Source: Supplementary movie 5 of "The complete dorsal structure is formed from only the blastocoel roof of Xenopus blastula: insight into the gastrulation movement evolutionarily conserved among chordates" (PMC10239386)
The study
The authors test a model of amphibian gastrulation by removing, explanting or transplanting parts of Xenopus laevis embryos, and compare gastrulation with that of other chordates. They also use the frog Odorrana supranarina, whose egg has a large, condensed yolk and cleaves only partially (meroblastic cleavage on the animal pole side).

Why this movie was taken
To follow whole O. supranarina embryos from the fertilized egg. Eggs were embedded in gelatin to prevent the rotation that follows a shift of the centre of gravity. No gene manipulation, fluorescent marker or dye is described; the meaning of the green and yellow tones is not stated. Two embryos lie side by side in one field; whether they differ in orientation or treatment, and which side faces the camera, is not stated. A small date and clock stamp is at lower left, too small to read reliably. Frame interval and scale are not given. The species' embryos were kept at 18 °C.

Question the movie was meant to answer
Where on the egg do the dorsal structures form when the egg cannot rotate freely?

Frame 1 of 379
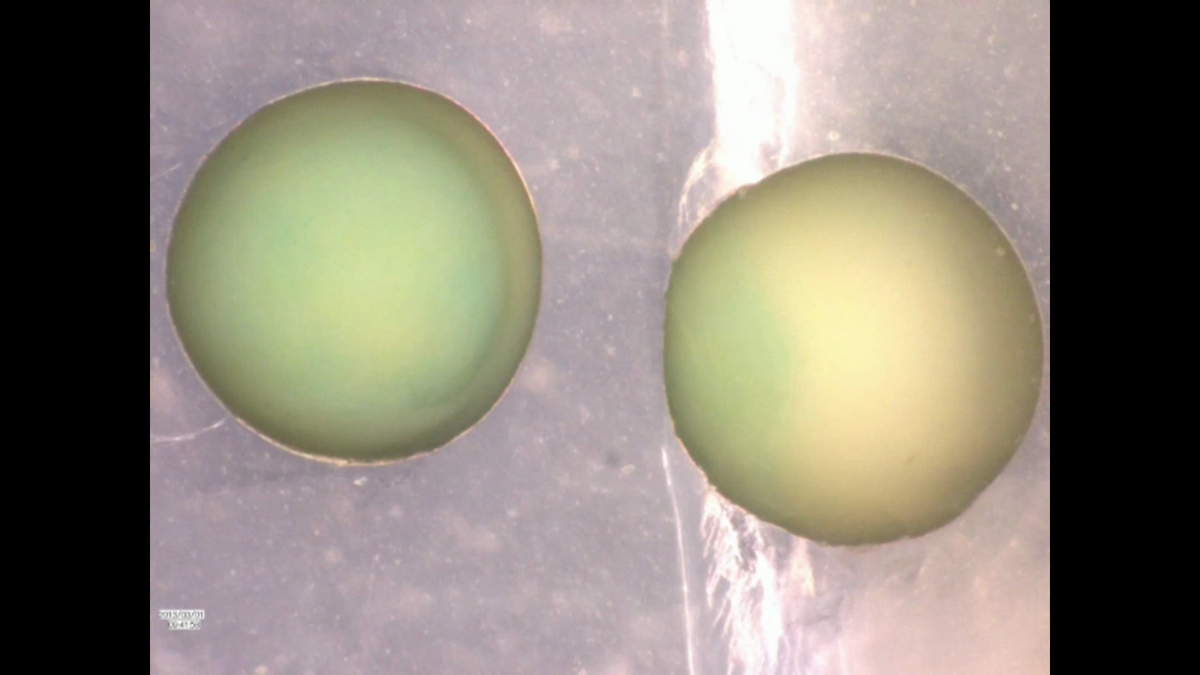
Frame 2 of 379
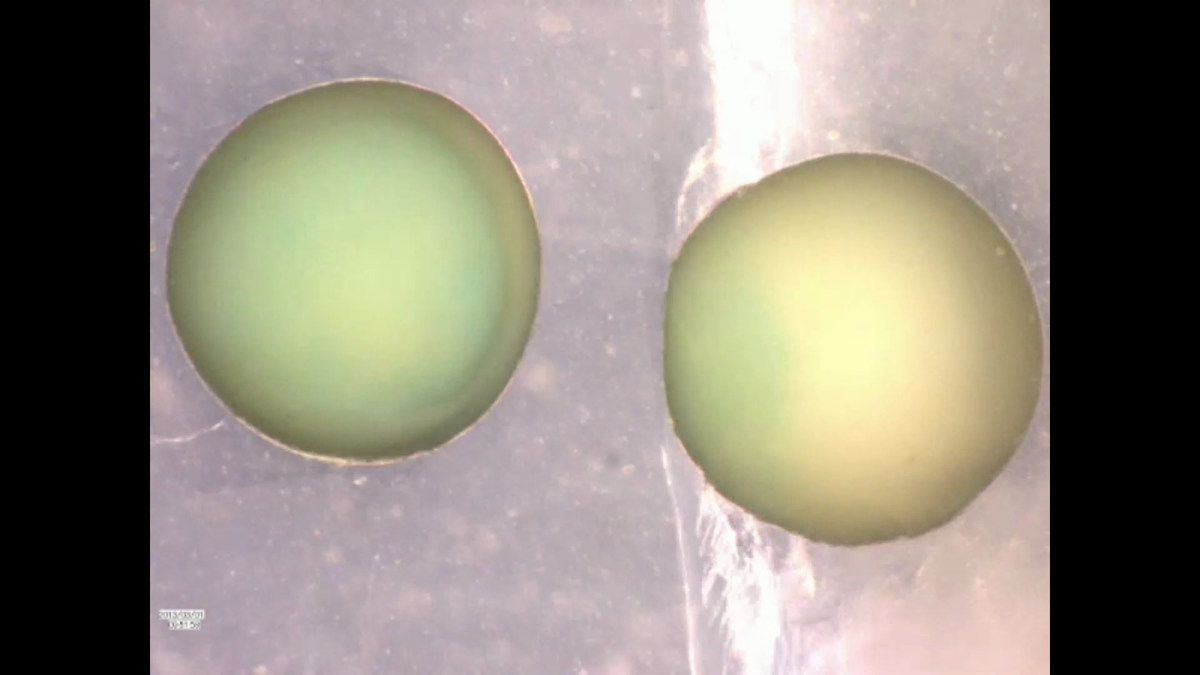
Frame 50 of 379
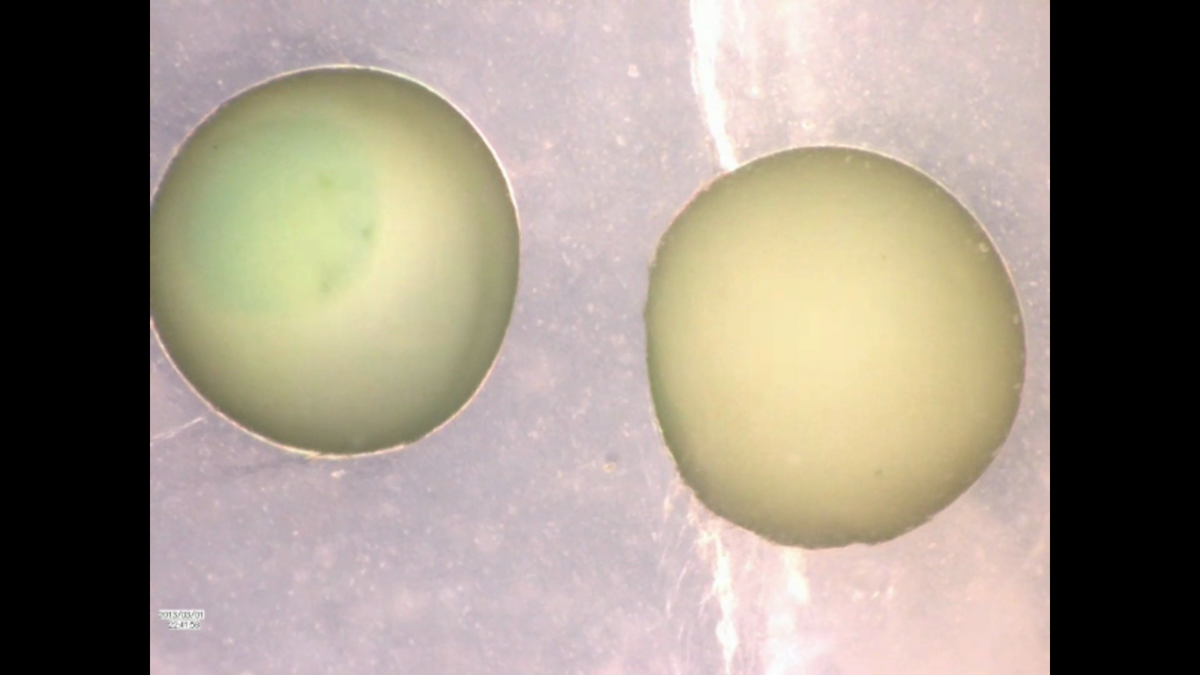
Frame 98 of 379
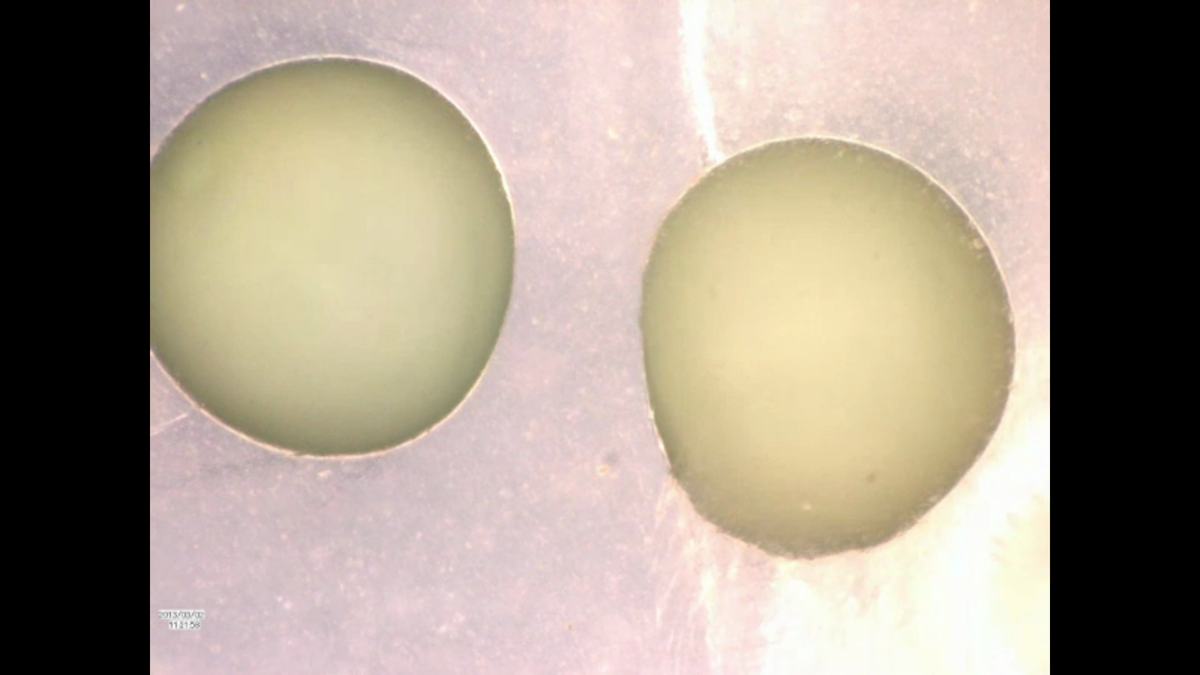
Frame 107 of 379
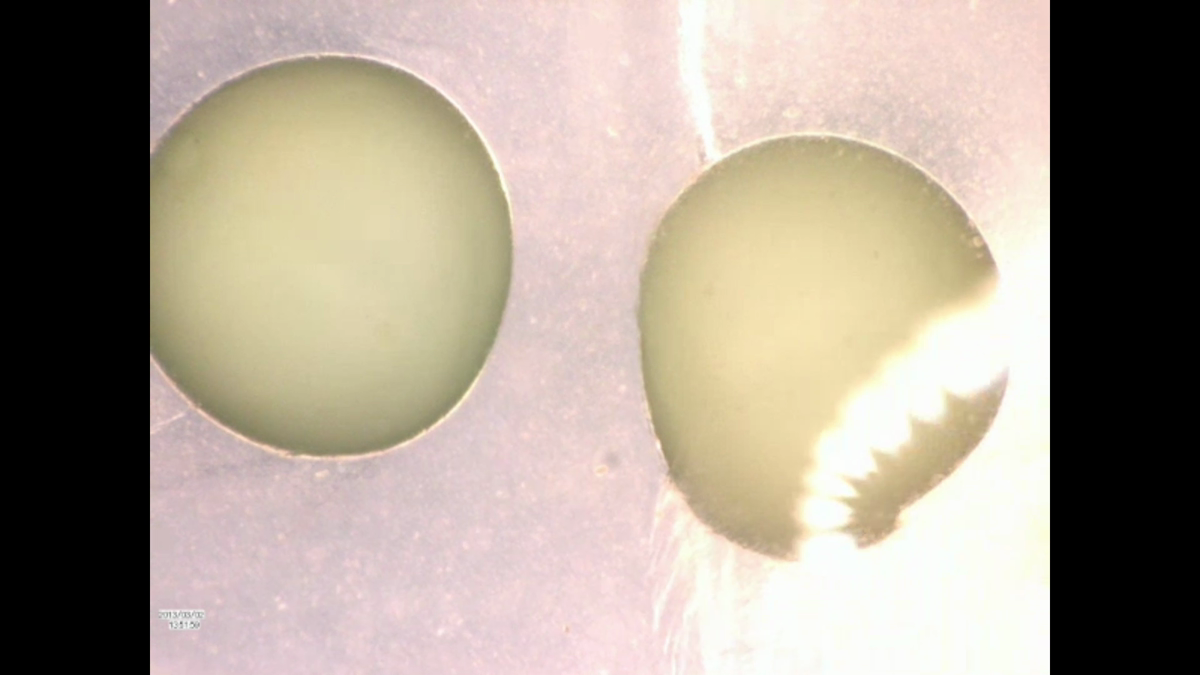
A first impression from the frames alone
Neural plate and closing neural groove form across the face that began as exposed yolk, aligned with the path of the yolk margin. Seen: yolk territory fills most of this face in frame 1. Its margin then sweeps toward one rim, and a keyhole-shaped pale field (frames 152-163), converging lines (173-184) and a midline seam with a slit (195) appear on the same face. The seam runs roughly parallel to the sweep. Its narrow end points to where the last yolk left view, and its wide end lies on the side the margin came from. Inference: if the embryo did not turn, dorsal tissue lies over the originally vegetal hemisphere and the dorsal lip travelled across it, rather than dorsal arising on the starting equator. The alignment ties axis direction to closure direction within one embryo.

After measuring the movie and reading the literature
Frog's back forms where yolk was exposed
In one of two yolky frog eggs held in gelatin, the cell sheet closed over the yolk mostly from one side and the future nerve cord later folded along that same path, as the paper reports; the second egg matched only partly, and turning of the egg inside its membrane is not fully ruled out.

What the movie cannot settle comes first. The claim needs proof that the egg did not turn while its yolk was being covered, and a mark for dorsal tissue. The first could be tested only in the left embryo and only to frame 50; the second not at all. Of the two embryos, one shows the future nerve cord on formerly yolk-covered surface.

An amphibian gastrula encloses its yolk by a shrinking ring of tissue, the blastopore lip. If the dorsal part does most of the travelling, the nervous system laid down behind it lies over the former yolky side. A free egg rolls, which hides this; hence the gelatin.

In the left embryo the observation stands. The yolk begins as a cap of about 53° facing the camera. Its lower-right margin crosses the face from +59° to -28° by frame 70, while the opposite margin stays near 52-64°, blurred by limb shading. The last yolk leaves toward azimuth 140-147°. Roughly 30 h later a seam forms at 137-138°, its slit inside the former yolk cap. A head later grows at one end and a tail at the other.

Symmetric closing plus a turn of about 47° could trace nearly the same path, so I tested for turning. Over frames 8-50, yolk texture moved 0.7 px relative to the gel, where turning would need about 81 px; artificial turns of 2-4° were recovered. This favours a moving lip. Three results weaken it: ectoderm texture was equally still, so some texture may belong to the membrane, and the tissue test was only weakly favourable; the few patches passing in frames 50-62 moved with the margin; and the greenest part of the yolk shifted about 10°. The match of seam and sweep is itself weak evidence, since the posterior end of any frog axis is the closing blastopore.

The right embryo's tail points roughly toward its yolk exit, but its faint seam lies on a face already covered at the start. Its motion could not be measured. The four other movies cannot test the claim.

None of this is new as a finding. The paper states that dorsal structures form on the vegetal side in this species, citing this movie, and draws it in Fig. 6d. Yanagi et al. 2015 described the lip closing from dorsal toward ventral, with the neural plate on the vegetal surface. What remains is a set of angles for one egg, a partial rotation test and a caution about the second egg.

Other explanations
1. Near-symmetric closure plus turning of the egg inside its membrane, as main cause in the left embryo: about 13%. FOR: the margin track alone cannot exclude it (32° of shrinkage plus about 47° of turning gives the same near margin and a far margin near 70°, against 63-64° measured at the limb; inference); the embryo turns inside its membrane in frames 376-379; points a-d above. AGAINST: 0.7 px of yolk motion against about 81 px needed in frames 8-50, with turns of 2-4° recoverable. That covers about the first half of the shift in cap centre.
2. Optical, lighting or splice artefact (about 1%): jumps known, none coincides.
3. The seam is not neural (about 3%). AGAINST: head at lower-right and tail at upper-left along this line. No marker is shown for this species.

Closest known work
Nearest: PMC10239386 (source; opened): same movie, same conclusion, qualitative. PMC4402005 (Yanagi et al. 2015; opened by passages): in gelatin-held embryos 'the blastopore lip starts closing from the position where the dorsal lip existed originally toward the ventral lip, so that the neural plate is formed on the vegetal surface' (Movies S1, S2, Fig. 10B); same claim including direction, and O. supranarina is among its animals, though the passages read do not name the species filmed. PMC2938725 (Ensatina salamander; opened by passages): asymmetric blastopore closure and a ventral lip near its final position in a large yolky egg, no gelatin. Left as new: only angles for one embryo, a partial rotation test, and the partial mismatch of the second embryo.

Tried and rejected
(a) Brown spot on the left head region as ectoderm mark: it stays put when the embryo turns in frames 376-379, so it is on the membrane or gel. (b) Dark spots at the yolk margin ride with it, so they cannot report yolk turning. (c) Texture at lags of 16 frames or more: r about 0.3 or less, uninformative; replaced by 3-frame steps. (d) Whole-face motion in frames 74-107 (left) and 5-160 (right): zero-lock 0.59-0.93, so the sums of up to 14.5 px largely mirror gel drift; rejected. (e) Late real turn as positive control: frames 376-377 gave incoherent shifts because the jump exceeds the search window; only the artificial turns serve as control. (f) Frame 14-to-60 persistence: gel control fell to r 0.48, uninformative. (g) 'Far lip side' patch, r up to 0.99: dominated by a membrane speck.

